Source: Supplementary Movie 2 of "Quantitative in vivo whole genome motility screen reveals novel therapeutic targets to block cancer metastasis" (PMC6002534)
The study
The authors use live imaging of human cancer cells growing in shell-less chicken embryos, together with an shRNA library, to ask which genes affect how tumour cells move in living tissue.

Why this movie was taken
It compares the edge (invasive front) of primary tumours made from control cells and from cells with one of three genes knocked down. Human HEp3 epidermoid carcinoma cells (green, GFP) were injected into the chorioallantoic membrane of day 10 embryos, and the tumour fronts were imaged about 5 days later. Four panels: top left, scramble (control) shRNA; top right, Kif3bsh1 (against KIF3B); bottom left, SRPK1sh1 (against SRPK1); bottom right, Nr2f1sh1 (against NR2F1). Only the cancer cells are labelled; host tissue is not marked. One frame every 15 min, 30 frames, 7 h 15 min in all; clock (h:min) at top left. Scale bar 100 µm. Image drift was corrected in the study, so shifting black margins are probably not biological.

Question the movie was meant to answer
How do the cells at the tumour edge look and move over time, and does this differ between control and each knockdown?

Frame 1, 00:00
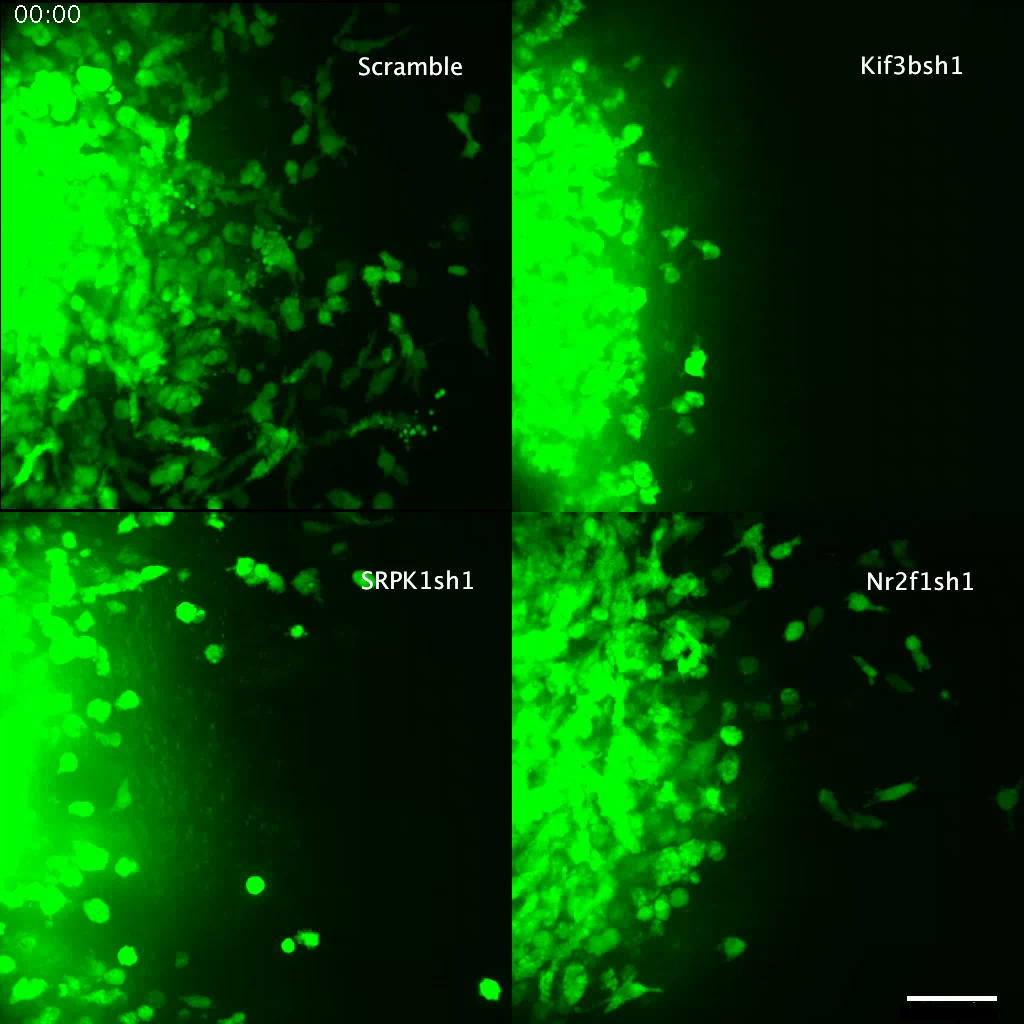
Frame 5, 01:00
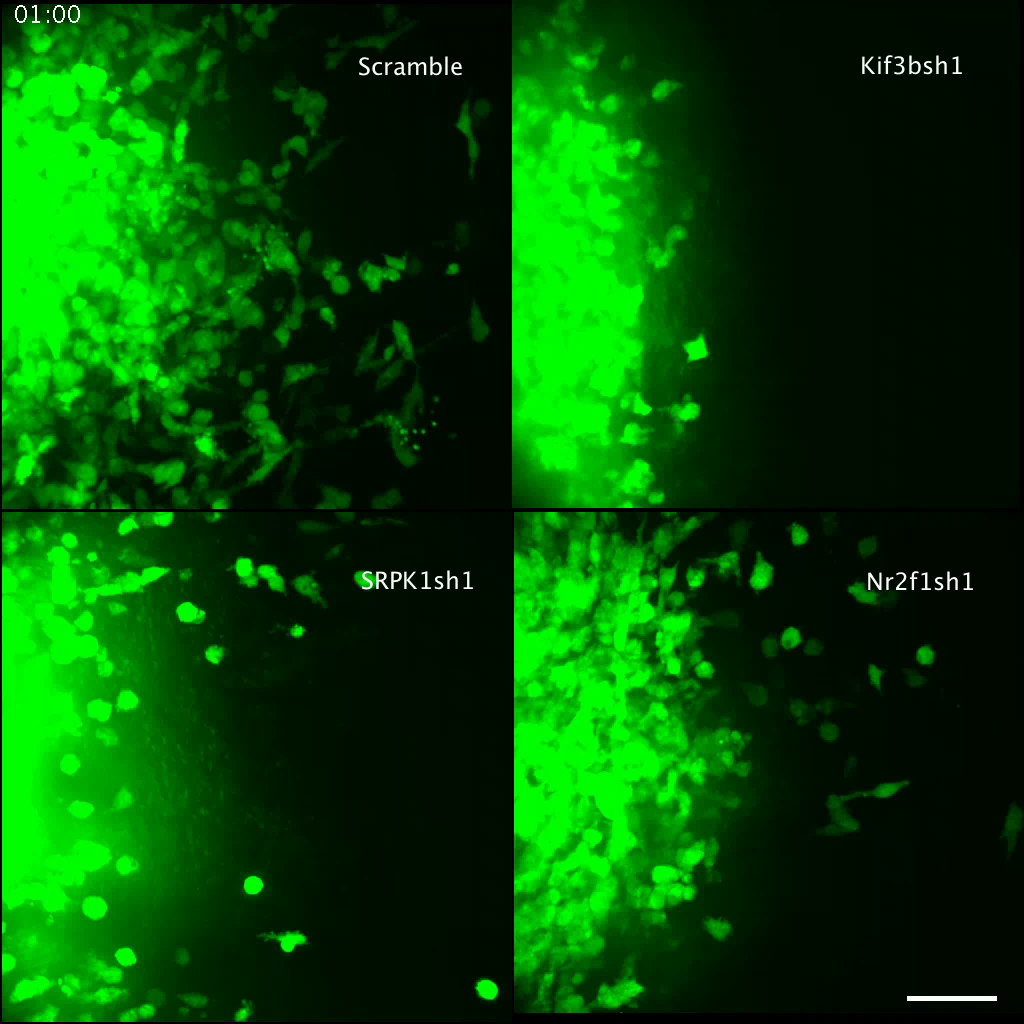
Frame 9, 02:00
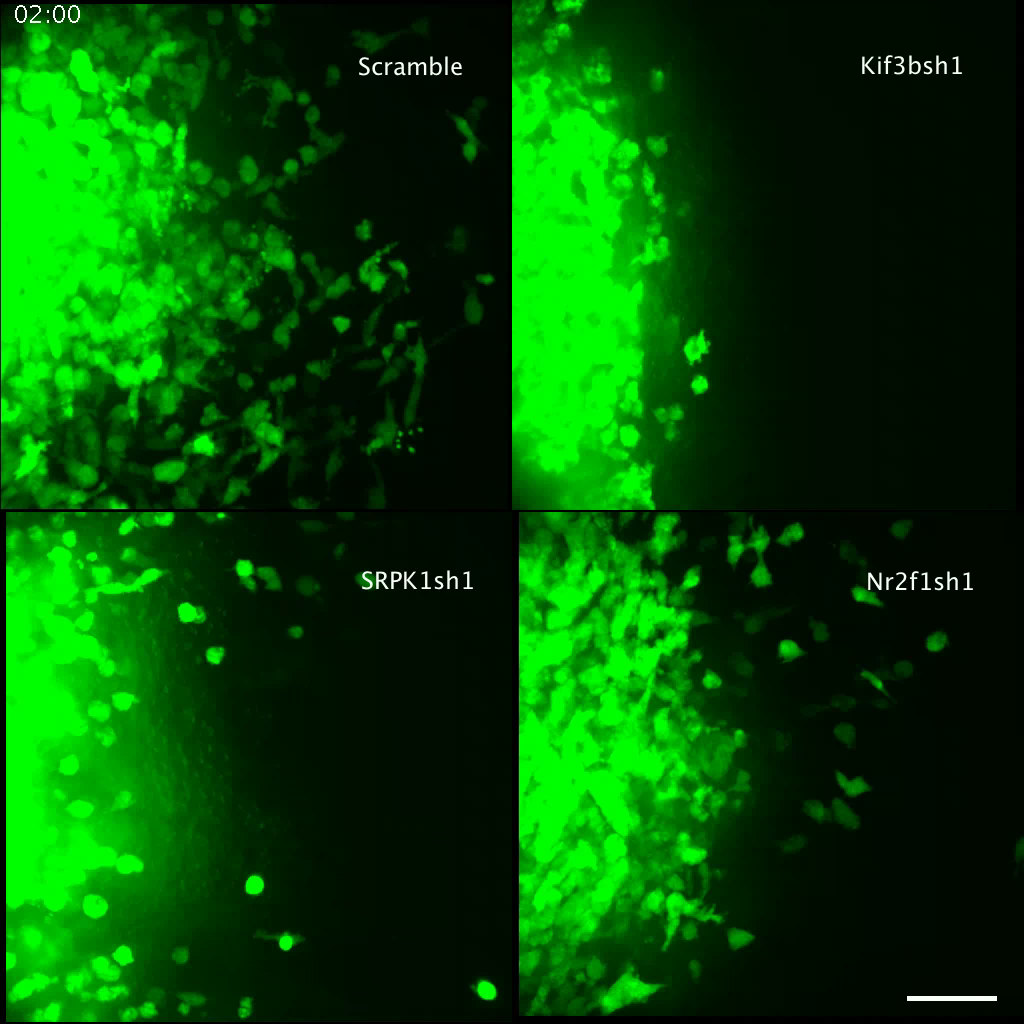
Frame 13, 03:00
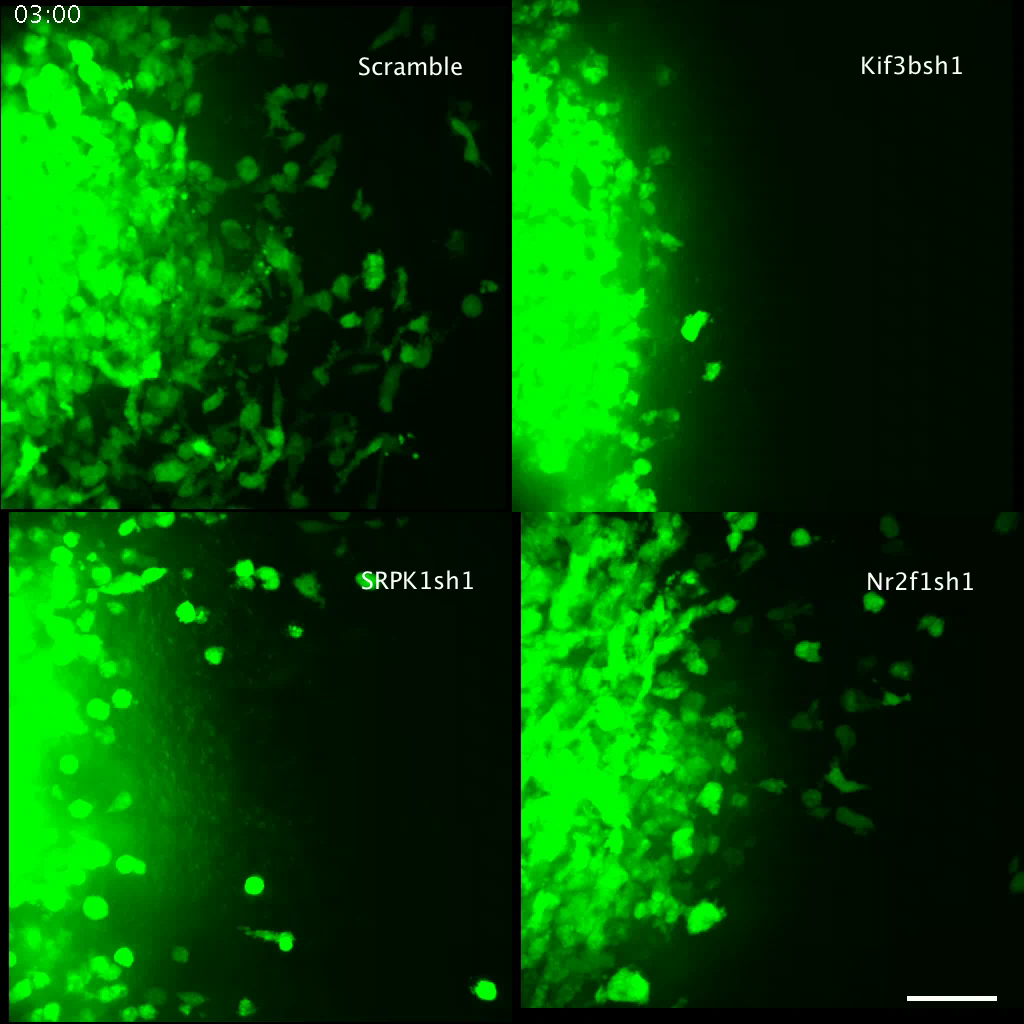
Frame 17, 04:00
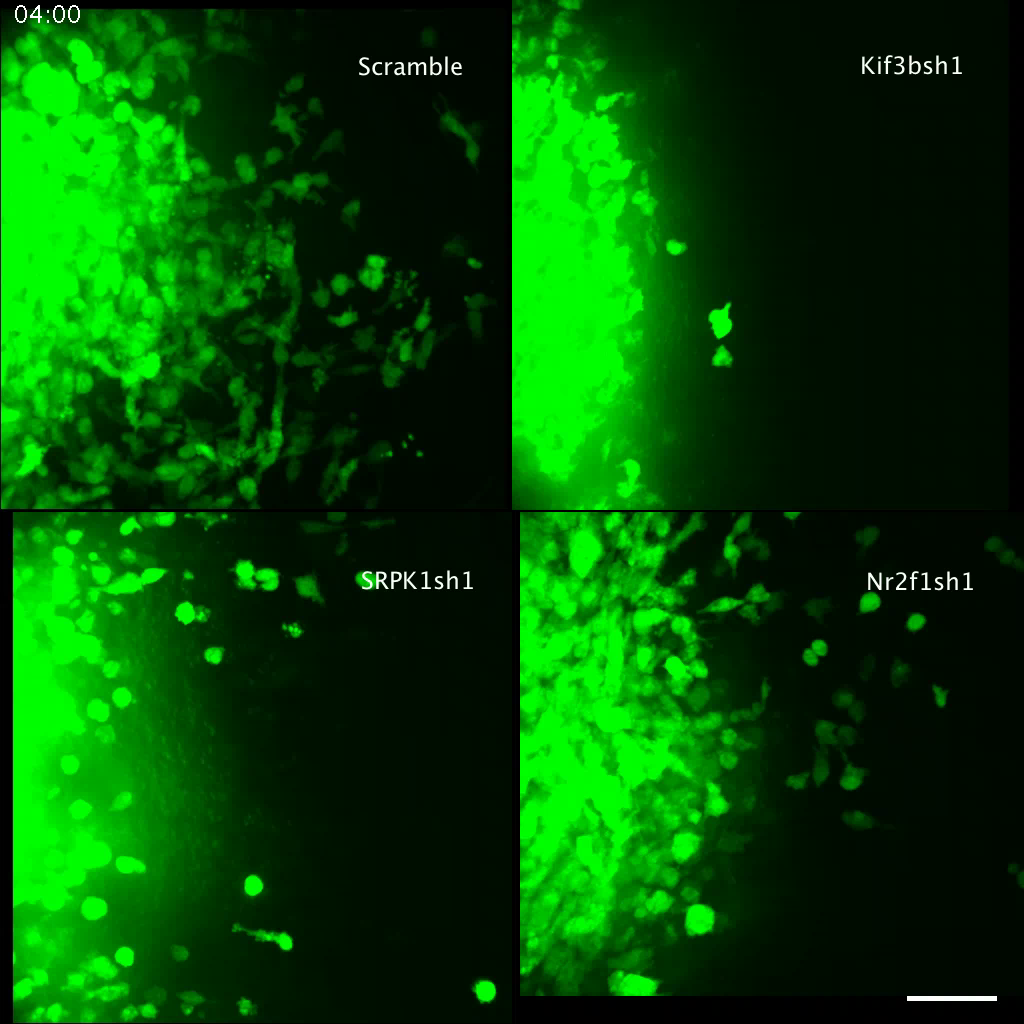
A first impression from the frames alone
Cells lie hundreds of micrometres from the tumour yet scarcely move, so present motility does not explain their position. Round cells sit well beyond the mass, the outermost roughly 350-400 µm away by the scale bar, and almost none changes place in 7 h 15 min. If they crawled there, they must have done so earlier and then stopped. Inference: they may have moved before knockdown was effective, been seeded at injection, been carried in or arrested within vessels, or lost viability. Each gives a different meaning to the scattered front, and only some involve a motility defect from SRPK1 loss.

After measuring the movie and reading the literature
Many tumour cells far from tumour barely move
In one tumour made of cells with reduced SRPK1, most of the well-tracked cells lying 100-440 micrometres ahead of the mass stayed within 10 micrometres of their starting place for seven hours while some still changed shape, but a minority did move, so how they got there cannot be told from this movie.

How these cells got ahead of the tumour cannot be tested here: no earlier images exist and vessels are unlabelled. What can be measured only partly supports the first reader.

In the SRPK1-knockdown panel the furthest cell lies about 441 µm from the dense mass and 216 µm from its nearest labelled neighbour. I counted every object beyond 100 µm. Of 22, 13 ended within 10 µm of their start after 7.25 h; of the 12 clear of the frame border, 9 did. Background texture stayed registered within about a micrometre, and the same two-hour measure gave 2.4 µm here against 10-23 µm in the other panels. Stillness is real for most well-seen distant cells.

It is not universal. Beyond 200 µm only 4 of 9 stayed within 10 µm; 5 moved 13-45 µm. Three of 22 moved outward by more than 10 µm, all at the border or doubtfully linked. The best-seen mobile cell elongates past a still neighbour and goes about 64 µm towards the tumour, roughly 9 µm/h. At that speed, outward and straight, 441 µm would take two of the five days since injection. Present motility therefore fails to explain the still majority, but a mobile minority remains possible.

The outlier repeatedly extends and withdraws short protrusions at constant brightness, so it is probably alive; one other cell is beaded. Movement before knockdown is unlikely: these were selected lines with reduced SRPK1 on blot. I favour deposition at injection between the membrane layers plus poor motility (45%), over earlier or intermittent crawling (35%) and vascular carriage (10%). This ranking is inference.

The paper reports the motility loss and uncoordinated protrusions and shows scattered SRPK1 cells with very short tracks in Fig. 2b. It describes cells beyond the edge, counted in snapshots, as having migrated there. By eye, Fig. 2e and g give SRPK1 tumours about twice the outlying cells of KIF3B tumours despite a lower velocity bar; no test compares these two. In this movie Kif3b cells move more, yet the median frame has none beyond 100 µm against 20 for SRPK1. That is one tumour each, so it may reflect the field chosen.

In Supplementary Movie 1 SRPK1 cells are again slowest, on 5 tracks, without the large distance. The nearest independent paper opened, on glioma borders (PMC6375955), already describes mixed motile and non-motile cells. What remains is a caution: position at day five is not a clean readout of motility. It does not overturn the motility defect.

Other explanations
1. Earlier or intermittent crawling, about 35%. For: the mobile pair cell at 9 µm/h, if outward and straight, would cover 441 µm in about 50 h and 216 µm in about 25 h; 4 of 22 objects moved >20 µm. So present motility cannot explain position for the still majority, but may for a mobile minority. Against: the best-tracked mobile cell goes inward; the outward ones are clipped, or doubtful; no cell was seen leaving the mass.
2. Moved before knockdown: under 5%. Screen-isolated, puromycin-selected lines, described as stable, with reduced SRPK1 on blot. Residual protein remains; partial knockdown would merge with rival 1.
3. Carried in or arrested in vessels, about 10%. HEp3 cells arrest and extravasate in the CAM after intravenous injection. Untested here: vessels unlabelled.
4. Lost viability: under 5% for the outlier and the elongating cell; 1 cell is beaded and may be dying; no viability dye, so not excluded for each still round cell.
5. Drift, focus or repeated frames: excluded as the cause of stillness; focus dips at frames 9-10 and recovers.
6. Out-of-field or deeper tumour making distances shorter: about 5% alone; could apply to the top and bottom groups, less to the outlier.

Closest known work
PMC6002534 (source, opened): low SRPK1 motility and cells outside the edge both reported; how still cells reached their place is not asked. PMC6375955 (opened, passages): nearest independent paper; intravital glioma borders hold motile (>2 µm/h) and non-motile cells. Same: a mixed front. Differs: tumour, no SRPK1, no origin test. PMC6551637 (authors' commentary, opened, passages): SRPK1 loss and compact colonies; issue not raised in what I read. PMC8674234, PMC9499919, PMC10886746 (abstracts only). Left as new: only the stated mismatch between position and present movement for SRPK1-knockdown cells, in one tumour.

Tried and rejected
Drift faking stillness (texture within 1 px). Death of the outlier (protrusions, stable brightness). Movement before knockdown. A tracker blind to motion (other panels 4-10 times higher). My own first wording that cells 'mostly' hold their places at all distances: the census weakened it beyond 200 µm (4 of 9). My earlier 'no outward movement': 3 of 22 objects went outward, though near the border or doubtful. Best-shift correlation not used (cropping and label-mask differences). Elongated-cell centroids used only at frames 1 and 30. Checks crashed and were rerun (13, 38).

